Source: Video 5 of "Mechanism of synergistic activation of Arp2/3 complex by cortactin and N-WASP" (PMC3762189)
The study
The authors use purified proteins, without cells, to study how two activators of the actin-branching Arp2/3 complex, cortactin and the VCA region of N-WASP, act together. They combine bulk actin polymerization assays, single-molecule TIRF microscopy and mathematical modeling.

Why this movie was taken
It is a small single-panel view of single cortactin molecules during an active branching reaction, in which actin filaments are still polymerizing. Actin (33% Oregon-Green labeled, 1 µM) is green; cortactin (residues 1-336, Alexa568 labeled, 2 nM) is red. The mix also holds unlabeled Arp2/3 complex (5 nM) and VCA (50 nM). Filaments are tethered to a coated cover slip through myosin. Two-color TIRF; the red channel was taken at about 5 frames per second, with green images taken less often (stated red:green image ratio 8:1), so green may update less often than red. No clock or scale bar is visible in the frames supplied; the camera scale was about 0.107 µm per pixel, if the movie was not resized.

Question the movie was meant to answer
Where on the actin network do single cortactin molecules bind, how long do they stay, and how does their binding relate in time to the formation of new branches?

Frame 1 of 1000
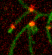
This is a minimal actin-branching machine built from purified proteins. Arp2/3 complex docks on the side of a mother filament and, once activated, starts a daughter at roughly 70°; the daughter's pointed end stays anchored in the junction while its barbed end grows. VCA brings actin monomers to Arp2/3 and promotes its active shape, but from other work it must let go before the daughter can elongate. Cortactin 1-336 keeps the acidic region that binds Arp2/3 and the repeats that bind filaments. Alone it activates weakly, yet it strongly boosts VCA, probably by displacing VCA from the nascent junction. Following single molecules tests whether cortactin arrives with a new branch and how long it remains.

The reaction is already under way, since labeled actin forms a network of forks and converging filaments. Cortactin occupies four discrete sites on it, with no comparably bright spot on bare surface. Two lie where filaments meet, as expected for binding to branch junctions, and the brighter may hold more than one molecule. Another sits beside a short actin segment, possibly a young daughter, and the fourth lies along a filament where no junction is clear. Filament crossings could mimic branches, and one frame cannot show arrival order or residence time.

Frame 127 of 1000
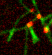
Cortactin is showing two kinds of binding: brief contacts along filament sides and long stays where filaments meet. The central junction keeps cortactin throughout, while the actin tuft beside it lengthens into a clear arm, probably one or more daughters adding monomers at their barbed ends. Cortactin therefore does not block elongation there, unlike VCA, which must leave (PMC3762362). Separate molecules could still be replacing one another.

The network is also branching near the right side. A short arm, probably a daughter, rises from the upper filament and lengthens with no cortactin held at its base, as expected if 2 nM cortactin reaches only some junctions. At the right site the cortactin signal doubles in one step near frame 83, as if a second molecule joined, and an actin arm becomes clear there afterward. Faint actin already lay beside it, so the order is unclear.

The top junction stays occupied but halves in one step near frame 50, fitting loss or bleaching of one of two labels. A new molecule settles where the central filament meets the upper one; both were already present, so it marks no visible new branch. The possible young daughter is instead the free end of the top junction's filament, which lengthens and swings across a neighbour without cortactin there, so crossing alone does not ensure binding.

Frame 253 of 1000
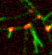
Cortactin arrives before a branch becomes visible. A molecule lands on the bare side of the left filament near frame 167 and stays; about 35 frames later (roughly 7 s at 5 frames per second) a short actin stub is clear at that spot and lengthens into a daughter. The stub grows steadily, about 0.09 pixel, or 10 nm, per frame, and running that growth back puts its start close to the landing, within a few seconds. Cortactin probably came in with, or joined, Arp2/3 at about the time of nucleation, and the delay may simply be how long a daughter takes to outgrow the optical blur. Arp2/3 and VCA are unlabeled, so the order relative to nucleation itself is unresolved. The signal remains while the daughter elongates, so cortactin is not expelled when growth starts.

Older junctions also take up cortactin. The site where the central filament meets the upper one dims, empties, then becomes occupied again, probably by rebinding, though label blinking is possible. A second cortactin settles beside the central one, at the base of the thin filament. The right junction keeps cortactin while its arm extends.

The central arm is probably two growing filaments: its tips separate and come together repeatedly, with no cortactin at the fork.

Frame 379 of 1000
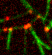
Cortactin stays at junctions while the daughters grow, yet turns over on filament sides. The new daughter on the left filament more than doubles its visible length with cortactin still at its base, so release is not needed even for sustained elongation. That signal weakens, perhaps because one of several labels bleached or left, but the branch remains attached.

On the sparse filament above it, one or two cortactins appear at changing positions, as expected for brief side contacts through the actin-binding repeats; sliding or filament swinging could contribute. Another molecule lands just beyond the new branch and remains. No stub has emerged there, so it may be side-bound or an early branching complex.

Where the central filament meets the upper one, the signal vanishes and returns again, fitting rebinding or blinking.

The central arm is now clearly two filaments: they separate along nearly their whole length, overlap, then cross again. The fork is therefore a crossing, explaining why cortactin ignores it.

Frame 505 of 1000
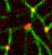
The left daughter has itself become a mother filament, so branching is now propagating to a second generation. A cortactin appears along its lower part while that side still looks bare, and a stub later emerges there and lengthens, with cortactin at its base. This repeats the earlier order: cortactin first, visible branch afterward. It probably joined a nascent Arp2/3 complex, though the molecule's continuity is unproven.

At the left daughter's own base, cortactin persists and then disappears, yet the daughter stays attached. Visible cortactin is thus not needed to hold that junction over this interval, although bleaching could hide a retained molecule. The neighbouring molecule that might have been an early complex left without producing a branch, favouring simple side binding.

At the top, a filament swings or grows across the cortactin-bearing one, and a short stub then appears beneath: a new daughter, or that filament's tip growing past. The central pair and right junction stay occupied, while the site between them empties.

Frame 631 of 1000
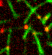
Branching is now spreading, and cortactin again precedes a visible daughter. A molecule lands on the bare side of the central arm near frame 531 and stays; only some 40 frames later does a stub begin to show beside it, reaching out to the right. Its signal drops by about half as the stub becomes clear, probably because one of several labels left or bleached, but some cortactin remains at the base.

Two more probable daughters grow. One lengthens down and left from the central site, where the cortactin pair was already seated; that pair is lost one molecule at a time, the site goes dark for a while as the daughter grows on, and then one and later two molecules return. Another sprouts from the upper filament close to where cortactin appeared briefly beforehand, so residence at its base may be short. A further molecule on that filament has stayed put without a stub.

The second-generation junction loses and regains cortactin while its branch holds, fitting rebinding or blinking. The top stub lengthens in line with the upper-right filament, favouring a filament growing across rather than a daughter. The top cortactin, present there since the start, keeps its place until it vanishes near frame 620 and leaves the crossing empty.

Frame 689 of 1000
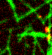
Older branches are now outlasting their visible cortactin. The central site, which has held cortactin for most of the movie, loses its last molecule early in this interval and stays dark, yet the filament reaching down and left from it still pivots there. The second-generation junction fades near the end, with its branch intact. A long stay can therefore end without debranching, as if Arp2/3 alone holds the junction, although bleaching would look the same as release. On the upper-right filament cortactin disappears, and late in the interval one comes back to the same place, fitting rebinding or blinking.

The right junction keeps its signal. On the new side branch of the central arm, cortactin persists until about frame 683 and then goes dark as a bright filament or bundle sweeps over the site. Actin cannot hide it in the separate cortactin channel, so it left, blinked, bleached or was lifted from the illuminated layer. That actin enters low on the arm and sweeps sideways up it, so this is probably a loosely tethered filament swinging as well as growing, not new branching. A cortactin sits where it meets a vertical filament beside the right junction, but overlap there hides whether this is a branch.

The upper filaments' tips meet, part and meet again with only a momentary cortactin visit, consistent with a contact and not a junction.

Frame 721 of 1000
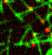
Cortactin is sampling the network more often: three occupied sites become about eight, mostly through brief side contacts. On the upper filaments molecules appear, change position and vanish within a few frames. One settles at or just beside the crossing at the top junction, which had held cortactin from the start until it emptied shortly before, so this is probably a return to an old binding region, although a filament also crosses there. The upper-right filament loses its molecule, and another then settles nearer the tip. Added filament length supplies more binding sites, but this jump is too quick for growth alone, so chance clustering probably contributes.

The thick central actin comes apart into several filaments that swing and cross again, supporting loose overlap over new branching. As it does, cortactin reappears at the base of the central arm's side branch, where it had gone dark some 25 frames before, so that junction was probably reoccupied or its label had blinked. A second molecule lands lower in the tangle, with no daughter yet distinguishable. The cortactin beside the right junction, where the bundle met the vertical filament, stays near that filament as the bundle comes apart, so it probably did not mark a branch between them. The right junction itself stays occupied. Actin images update less often, so a moving filament can leave cortactin looking detached.

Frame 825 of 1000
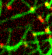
Cortactin's longest stay in the central tangle is at a branch junction. Of the two molecules there, the lower soon leaves, while the upper stays at the base of the side branch that grew from the central arm, as bright actin extends and swings around it, ending pointed toward the right junction. A fixed base with a mobile, longer arm fits that daughter still anchored by Arp2/3, although overlapping filaments make the arm hard to trace continuously. The right junction remains occupied throughout.

Another cortactin becomes clear at the base of a stub below the central arm and stays as it lengthens. That stub was already visible, so this molecule may have joined or rejoined an existing branch.

At the upper crossing, the site of the original top junction, cortactin stays for a while, disappears, and flickers back only in the last few frames. Meanwhile a thin filament becomes visible rising from it, perhaps a daughter or a filament arriving from outside. Repeated occupancy fits an old junction that still binds cortactin, but a crossing filament blurs that reading.

The upper filament's left end keeps growing after its neighbour swings away, confirming their tips only touched. Other cortactins come and go along filament sides.

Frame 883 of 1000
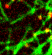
Cortactin holds some sites while side-bound molecules keep turning over, but one of its longest stays now needs care. The right-junction molecule keeps its position as the actin beside it swings away or dims, sits alone for part of the interval, then meets actin again. Its junction may have left the thin illuminated layer, or the molecule may be stuck to the cover slip. Its steadiness does not decide between them, because junction molecules elsewhere have been just as still, and early on this site moved with its filament.

The central-tangle junction is better supported: cortactin stays at the base while the actin arm repeatedly changes direction. Cortactin also persists at the stub below the central arm.

The upper crossing loses cortactin early and stays empty, yet its left arm still pivots there. Arp2/3 could hold it without visible cortactin, but a myosin tether or a second filament lying across would also provide a pivot. Nearby, one of two adjacent molecules leaves and the other remains. I see no clear new daughter, mainly swinging filaments that overlap and separate.

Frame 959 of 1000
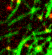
Cortactin leaves the central-tangle junction while the filaments still meet there. One or two more molecules first land beside the resident one, the cluster separates, and then all of it goes dark. An Arp2/3-held branch that no longer needs cortactin fits this, but bleaching and blinking remain possible.

Old branch sites seem to be revisited. A molecule pauses on the faint actin that still pivots at the original central junction; a later one settles just beside it, where cortactin also sat earlier but little actin is now detectable. That filament may have faded or risen out of the illuminated layer, though a molecule stuck to the cover slip would look the same. At the lower left a new arrival stays at the place on the left daughter where the second-generation branch formed, even as the thick central actin swings away, so it probably rejoined that junction.

The right-junction molecule again sits briefly alone while its actin swings off and returns. By contrast, the molecule at the tip of the short upper-left filament shifts position from moment to moment, probably riding on moving actin. Cortactin remains near the stub below the central arm. I see no convincing new daughter.

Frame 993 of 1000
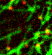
Cortactin turns over on a network that is mostly moving rather than branching, and I see no convincing new daughter. Two molecules, on the upper filament and at the right edge, are lost early, while another visits the upper crossing and is gone almost at once. A second molecule lands beside the resident one on the short actin at upper right, stays for part of the interval, then leaves. These differing stays fit side contacts or weak rebinding.

The upper-left molecule stays at the end of its short filament, still jittering as before, until a longer swinging filament sweeps over it. Overlap there could look like new binding or even a branch, although nothing was recruited.

A weak cortactin signal returns to the central tangle, so last time's darkness was not necessarily final departure; rebinding or blinking fits. At the left, a bright filament sweeps up and down across the faint left daughter and makes a T that looks like a side branch, but the meeting point slides along the daughter, so this is a crossing. The daughter itself stays in place long after cortactin left its base, as if Arp2/3 holds it, while cortactin persists lower down near the second-generation junction. The right junction stays occupied, and a second molecule joins beside it at the end.

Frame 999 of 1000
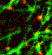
Cortactin is exchanging on a network that cannot be judged in this short interval, roughly a second at the stated camera rate. The actin image is identical throughout and so was not refreshed, and cannot show whether a branch started.

The signal of the resident molecule on the short actin at upper right is single until the very end, then about doubles and broadens. A second molecule has probably landed almost on top of it, closer than the earlier companion, although one frame cannot show whether it stays and a brightness flicker could look the same. Another cortactin appears late at the lower end of the actin below the central tangle, with no branch visible.

The companion that had just joined the right junction is gone by the end while the resident remains, so that was a brief visit. The central tangle keeps its weak signal, and the molecules below the central arm and at lower left also persist, varying in brightness. Side contacts therefore turn over within seconds beside longer-lived sites, some of which may not be junctions.

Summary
Arp2/3 complex, activated by VCA and cortactin, builds branches on the sides of existing filaments, and each daughter grows at its barbed end. At about 5 frames per second the movie spans roughly 200 s, perhaps more: the left daughter's 10 nm per frame would then be about 18 subunits per second, faster than the roughly 10 usually expected at 1 µM actin. At the start, cortactin occupies four sites, two where filaments meet. By frame 127 (about 25 s) arms extend from the center, from the right site, and from the upper filament, the last with no cortactin at its base. Near frame 167 (33 s) cortactin settles on the bare left filament, and a stub is clear there by about frame 200. By frame 505 (about 101 s) that daughter has become a mother, and by 631 (about 126 s) further probable daughters have grown. By 689 (about 138 s) the central site is dark, but its filament still pivots there. Afterwards actin crowds the field and loosely tethered filaments swing and cross, while cortactin turns over on filament sides and returns to several old sites. I could not assign a new daughter with confidence after frame 631.

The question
The movie answers partly. Cortactin binds filament sides and junctions. About two thirds of tracked appearances last 10 frames (2 s) or less, whereas a few exceed 150 frames (30 s), mostly at sites where filaments meet: the top site is occupied for about 620 frames, the base of the left daughter for about 290. In three cases (arrivals near frames 167, 419 and 531) cortactin landed about 35–45 frames (7–9 s) before the daughter was visible and was present as the stub lengthened, so its release is not needed for growth. That delay is about what a daughter needs to outgrow the optical blur, and the left daughter's growth extrapolates back to within a few seconds of the landing. Cortactin therefore probably arrives near nucleation; whether it comes first is unresolved, because Arp2/3 is unlabeled and actin images update every eighth frame. Bleaching, blinking, rebinding, crossings and possible surface sticking prevent firm residence times.

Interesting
1. Branches outlast visible cortactin. The left daughter loses it near frame 461 and still stands near frame 977, about 100 s later; the second-generation branch also holds when dark (frame 689). Arp2/3 may hold a mature junction alone, with cortactin needed mainly during its formation, although with debranching under load cortactin slows branch loss about twofold (PMC10152144). Moderate confidence; bleaching or a myosin tether could mimic this. Test: label Arp2/3 too, vary laser power, and compare debranching with and without cortactin.

2. Junctions lose and regain cortactin (central-to-upper junction, frames 253–379; second-generation branch, frames 631 and 959; side branch of the central arm, frame 721). In the companion movie of preformed branches, cortactin also lands on and leaves existing junctions. Junctions may keep an open site, probably on activated Arp3 and the first daughter subunits (PMC11102864), which could let a cell re-stabilize old branches. Moderate confidence, since dyes blink. Test: use two differently labeled cortactins, or wash out free cortactin and see whether return stops.

3. A young daughter soon becomes a mother (frame 505). Newly grown actin, richer in ATP or ADP-Pi, may favor branching or cortactin capture. Low confidence from one case, and exposed length alone could explain it. Test: map branch positions against the age of the actin, then repeat with ADP-actin filaments or phosphate added.

